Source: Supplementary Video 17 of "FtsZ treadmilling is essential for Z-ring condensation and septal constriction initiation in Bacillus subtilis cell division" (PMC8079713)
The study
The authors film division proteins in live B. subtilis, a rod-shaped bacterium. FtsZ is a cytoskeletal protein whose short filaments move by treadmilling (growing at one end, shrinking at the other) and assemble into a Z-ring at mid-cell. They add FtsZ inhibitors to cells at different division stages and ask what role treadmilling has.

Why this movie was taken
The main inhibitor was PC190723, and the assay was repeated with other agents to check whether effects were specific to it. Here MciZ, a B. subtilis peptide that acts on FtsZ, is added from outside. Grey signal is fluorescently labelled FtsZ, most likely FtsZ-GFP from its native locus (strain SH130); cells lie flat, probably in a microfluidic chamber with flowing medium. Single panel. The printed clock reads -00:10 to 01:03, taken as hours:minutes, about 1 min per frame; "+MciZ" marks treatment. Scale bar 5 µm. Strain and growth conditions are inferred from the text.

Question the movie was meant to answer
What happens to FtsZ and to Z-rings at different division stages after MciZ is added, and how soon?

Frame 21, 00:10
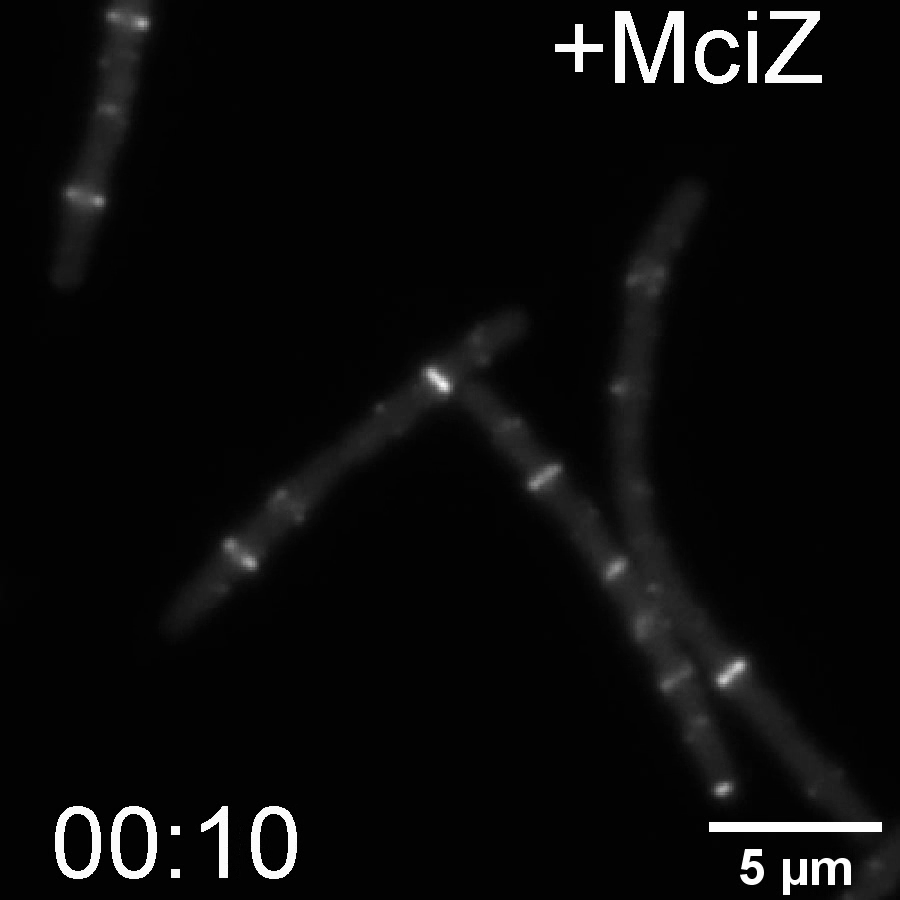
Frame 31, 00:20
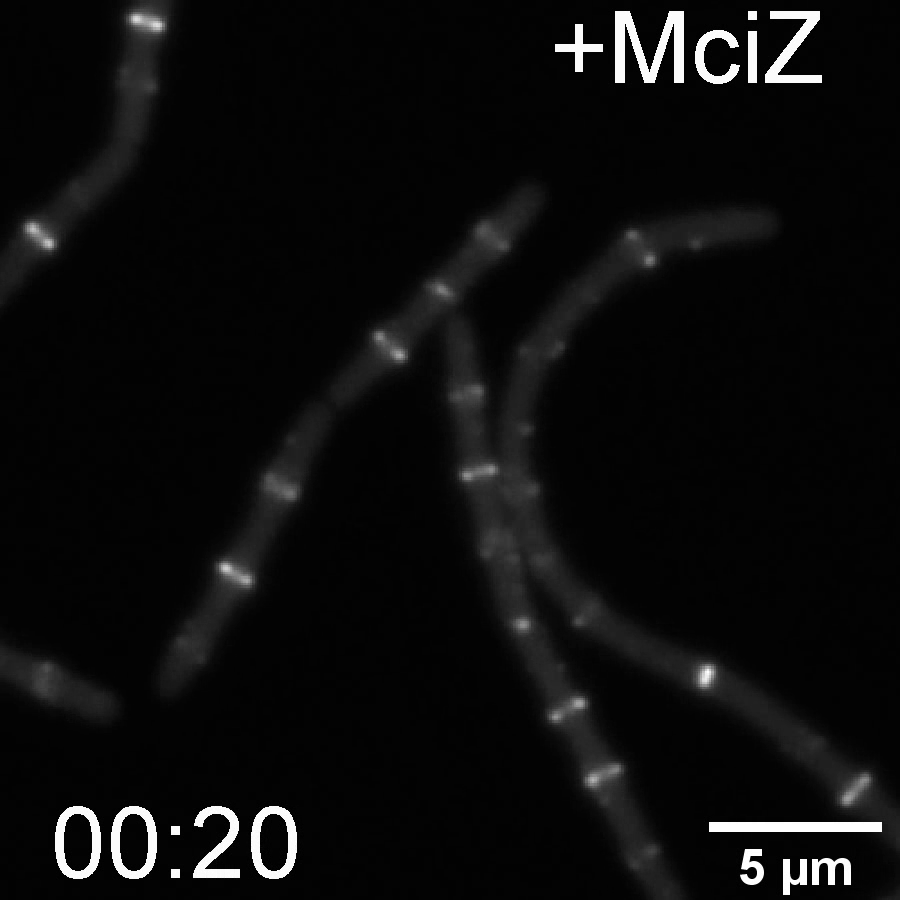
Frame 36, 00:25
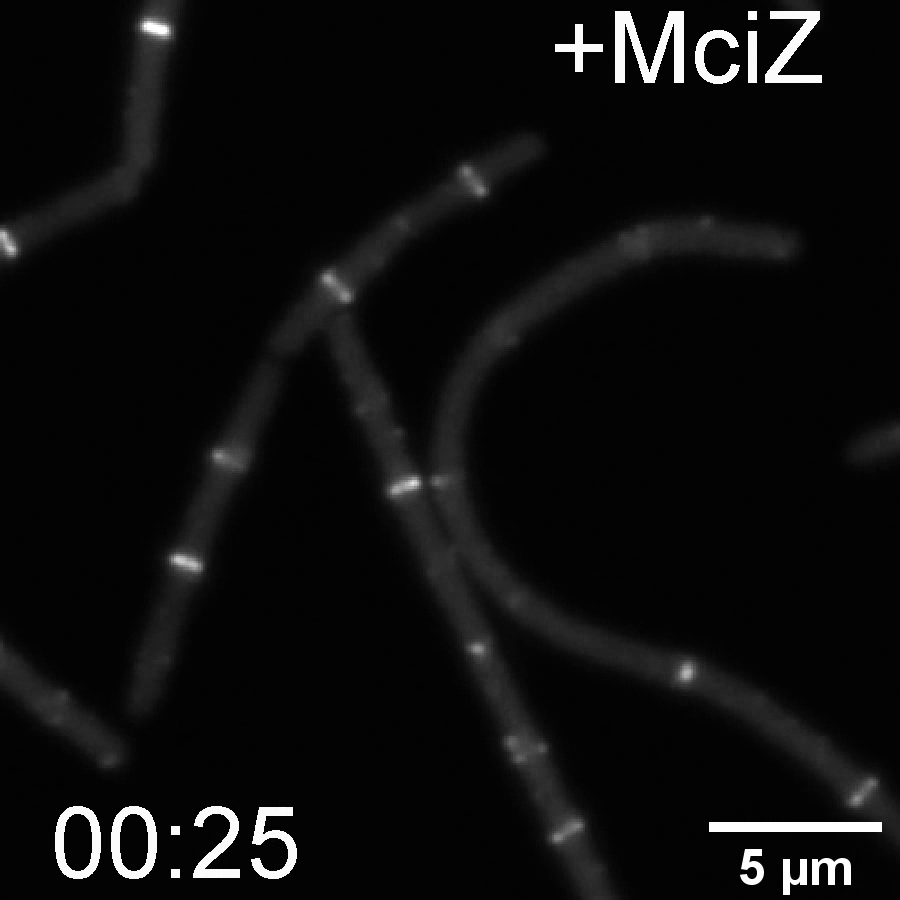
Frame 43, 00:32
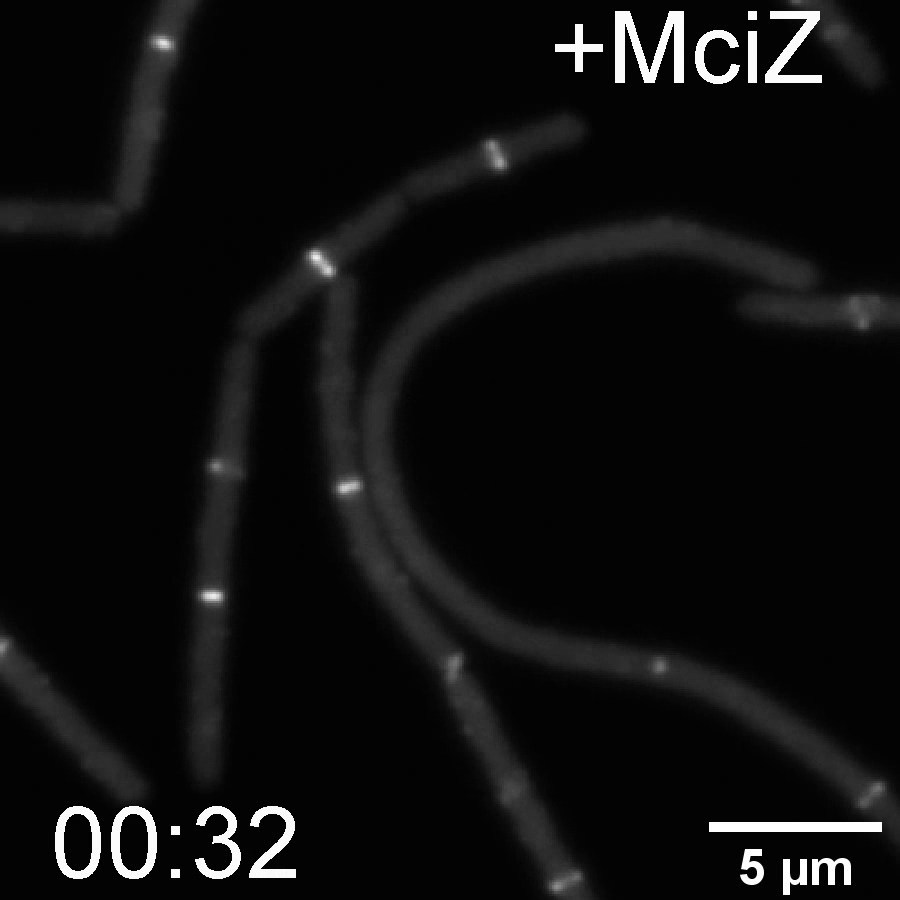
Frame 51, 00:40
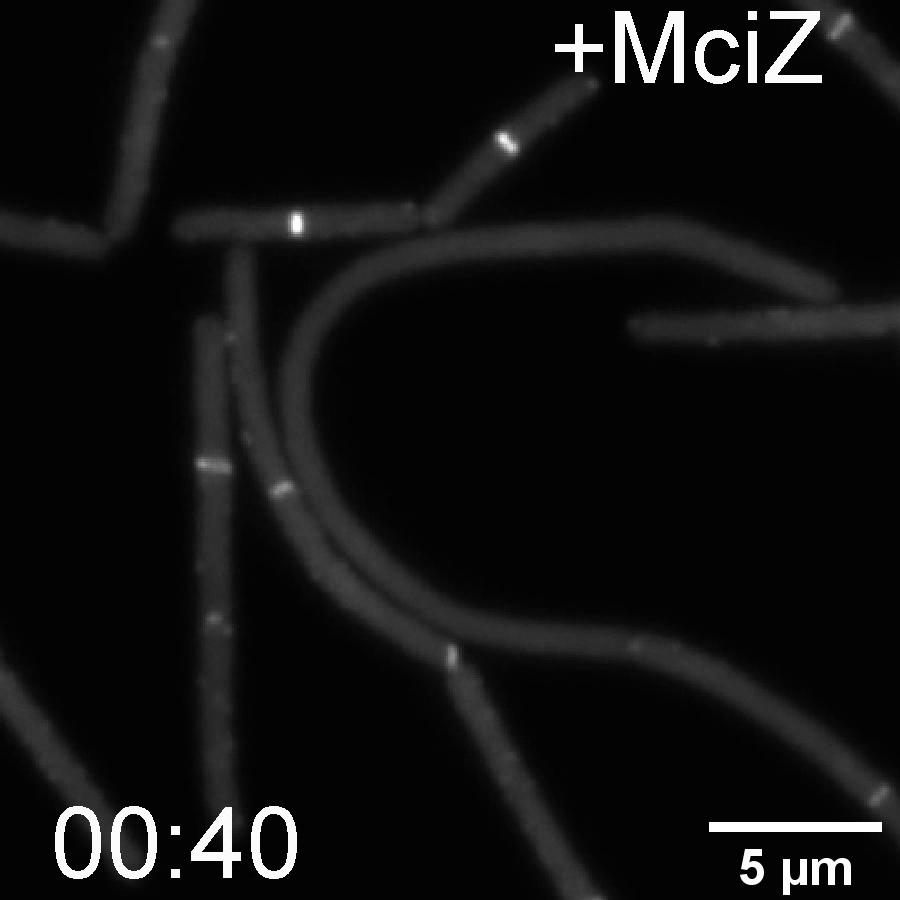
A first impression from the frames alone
One septal FtsZ remnant lasts nearly an hour, from narrowed ring to new pole, while two other septa lose theirs in about six minutes. Seen: the middle chain's central ring is a compact bar at 00:04 and a small dim spot by about 00:10. A spot keeps the same place in the order of sites (below the bright ring, above two lower rings) through 00:20, 00:25 and 00:31. It ends as the spot on one pole after the cells part at about 00:45, and is still there at 01:03. The notes treat the shrinking remnant and the polar spot separately, but they appear to be one structure. In contrast, the originally horizontal cell's central ring goes from bright at -00:02 to gone by about 00:06, and its next ring from bright at 00:15 to gone by about 00:23. Established: FtsZ normally leaves a closing septum and is reused. Inference: this remnant was already long-lived before MciZ visibly acted, so the drug alone does not explain it. A stalled septum, or FtsZ held by an anchor such as SepF, EzrA or DivIVA-linked proteins, are options. Its survival while loose filaments dissolve suggests slow exchange with the pool.

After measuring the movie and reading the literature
One leftover division-ring dot outlasts its neighbours
At one of six bacterial division sites followed in this movie, roughly a third of the FtsZ protein stayed behind as a dot for at least 52 minutes and ended up on only one of the two new cell ends, which looks like a long-lived example of a leftover already known from untreated cells.

When B. subtilis closes a septum, most FtsZ leaves and is reused. The question was whether one septum in the MciZ movie kept a remnant for nearly an hour while others cleared in minutes.

What could not be tested comes first. One septum, with no photobleaching, membrane dye, second label or matched untreated film, cannot establish slow exchange, a stalled septum, an anchor or a drug effect.

What is seen is solid. The middle chain's spot is present in all 74 frames. Its distance from the next ring grows smoothly from 131 to 295 pixels in frames 25-63, as for one site in a lengthening cell. Its excess intensity fell by almost 60% at about 00:05-00:12, then declined about 0.5% per minute for 52 minutes. At 00:45 the cells parted and one pole kept the dot. The plateau is not perfectly flat: contrast flickers, and relative to the cytoplasm, which brightens, the spot roughly halves.

It is the longest of a range. Of six septa followed, one kept its spot at least 52 minutes, one kept a dimmer residue at least 22 minutes, two about 10 minutes, and two fell near background about six to twelve minutes after dimming began. The middle chain's lower pole also carried an FtsZ bar from the first frame, before any drug, for almost half an hour. The authors say MciZ needs about 20 minutes to disassemble filaments, so this remnant began without visible drug action, as the first reader inferred. Whether the drug prolonged it is open.

Other movies give weak support. None of five shows a tracked post-constriction spot of 50 minutes. Under PC58 one septum kept a faint spot up to about 33 minutes, while two others dimmed sooner. A D213A septum appears to keep a dot for about an hour, by eye. The untreated slow-growth film shows none in sampled frames. PC19 foci mask the question.

The source paper and its reviewer MciZ figure score constriction and condensation, not remnants. The phenomenon itself is known: Yu et al. found wild-type Z-rings staying at poles after division, with persistence longer than the division time, until Min removes them as the midcell ring matures. I did not see their polar-duration figure, which would show whether 52 minutes is unusual. The best reading is a long-lived example of that remnant. What is left as new is modest: one case followed through MciZ and inherited by one pole.

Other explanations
1. A slowly exchanging or aggregated FtsZ clump (about 20%). For: near-constant raw excess while most rings dissolve; one-sided inheritance. Against: contrast flickers 2.4-5.0, and the value relative to cytoplasm roughly halves. Decisive test (photobleaching) cannot be run on this film.

2. A stalled or incomplete septum (about 10%). For: cells visibly part only at frame 56. Against: the spot outlives parting by 18 min, and delayed parting is ordinary in chaining B. subtilis (established knowledge). No membrane dye.

3. Anchor retention by SepF, EzrA or DivIVA/Min: compatible with the best reading or with rival 1; untested.

4. MciZ as the origin (about 5%). Against: timing. It could still prolong the remnant; untested.

5. Artefact (under 3%): a switched object, drift or saturation. Against: smooth distance curve in frames 25-63, unsaturated plateau.

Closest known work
PMC7078482 (Yu et al. 2020, opened) is nearest. Same: time-lapse of FtsZ in B. subtilis in microfluidics; rings remain at poles after division in wild type; persistence is longer than the division time (39 +/- 12 min); indefinite without MinD. Different: no MciZ; the focus is described as split between both daughters. Left as new: one remnant followed through MciZ treatment and inherited by a single pole.

PMC2844427 (van Baarle and Bramkamp 2010, opened). Same: divisome proteins stay at young poles when disassembly fails; 20% of wild-type poles carry FtsA-YFP against 70-80% in min mutants. Different: FtsA reporter, genetic cause.

PMC5045927 (Araujo-Bazan 2016, opened in part). Same: exogenous MciZ disrupts Z-rings. Different: cells examined after 3 h incubation; no remnant tracking in the passages read.

PMC13725322 (abstract only): Min disassembles FtsZ rings after septation.

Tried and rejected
A new assembly at another place: rejected by the smooth distance curve; rapid exchange at the same place is not rejected. Saturation creating the plateau: rejected. 'Only one septum leaves a remnant': rejected. MciZ as the origin: disfavoured by timing. 'Insensitive to MciZ', as I first wrote: withdrawn, since the value relative to cytoplasm roughly halves. PC58 right-hand spot lasting to frame 68: rejected as a repeat, because it is the edge of a ring with no clear constriction. PC58 septum 'rt': contrast 1.7-2.9 with dips, two spots late, and tracking ended with my seeds at frame 44; weak support. Two other PC58 septa dimmed to 2.4 by frame 17 and 1.8 by frame 29, where my seeds ended; this goes against a general effect. PC19 movies: foci mask any remnant.

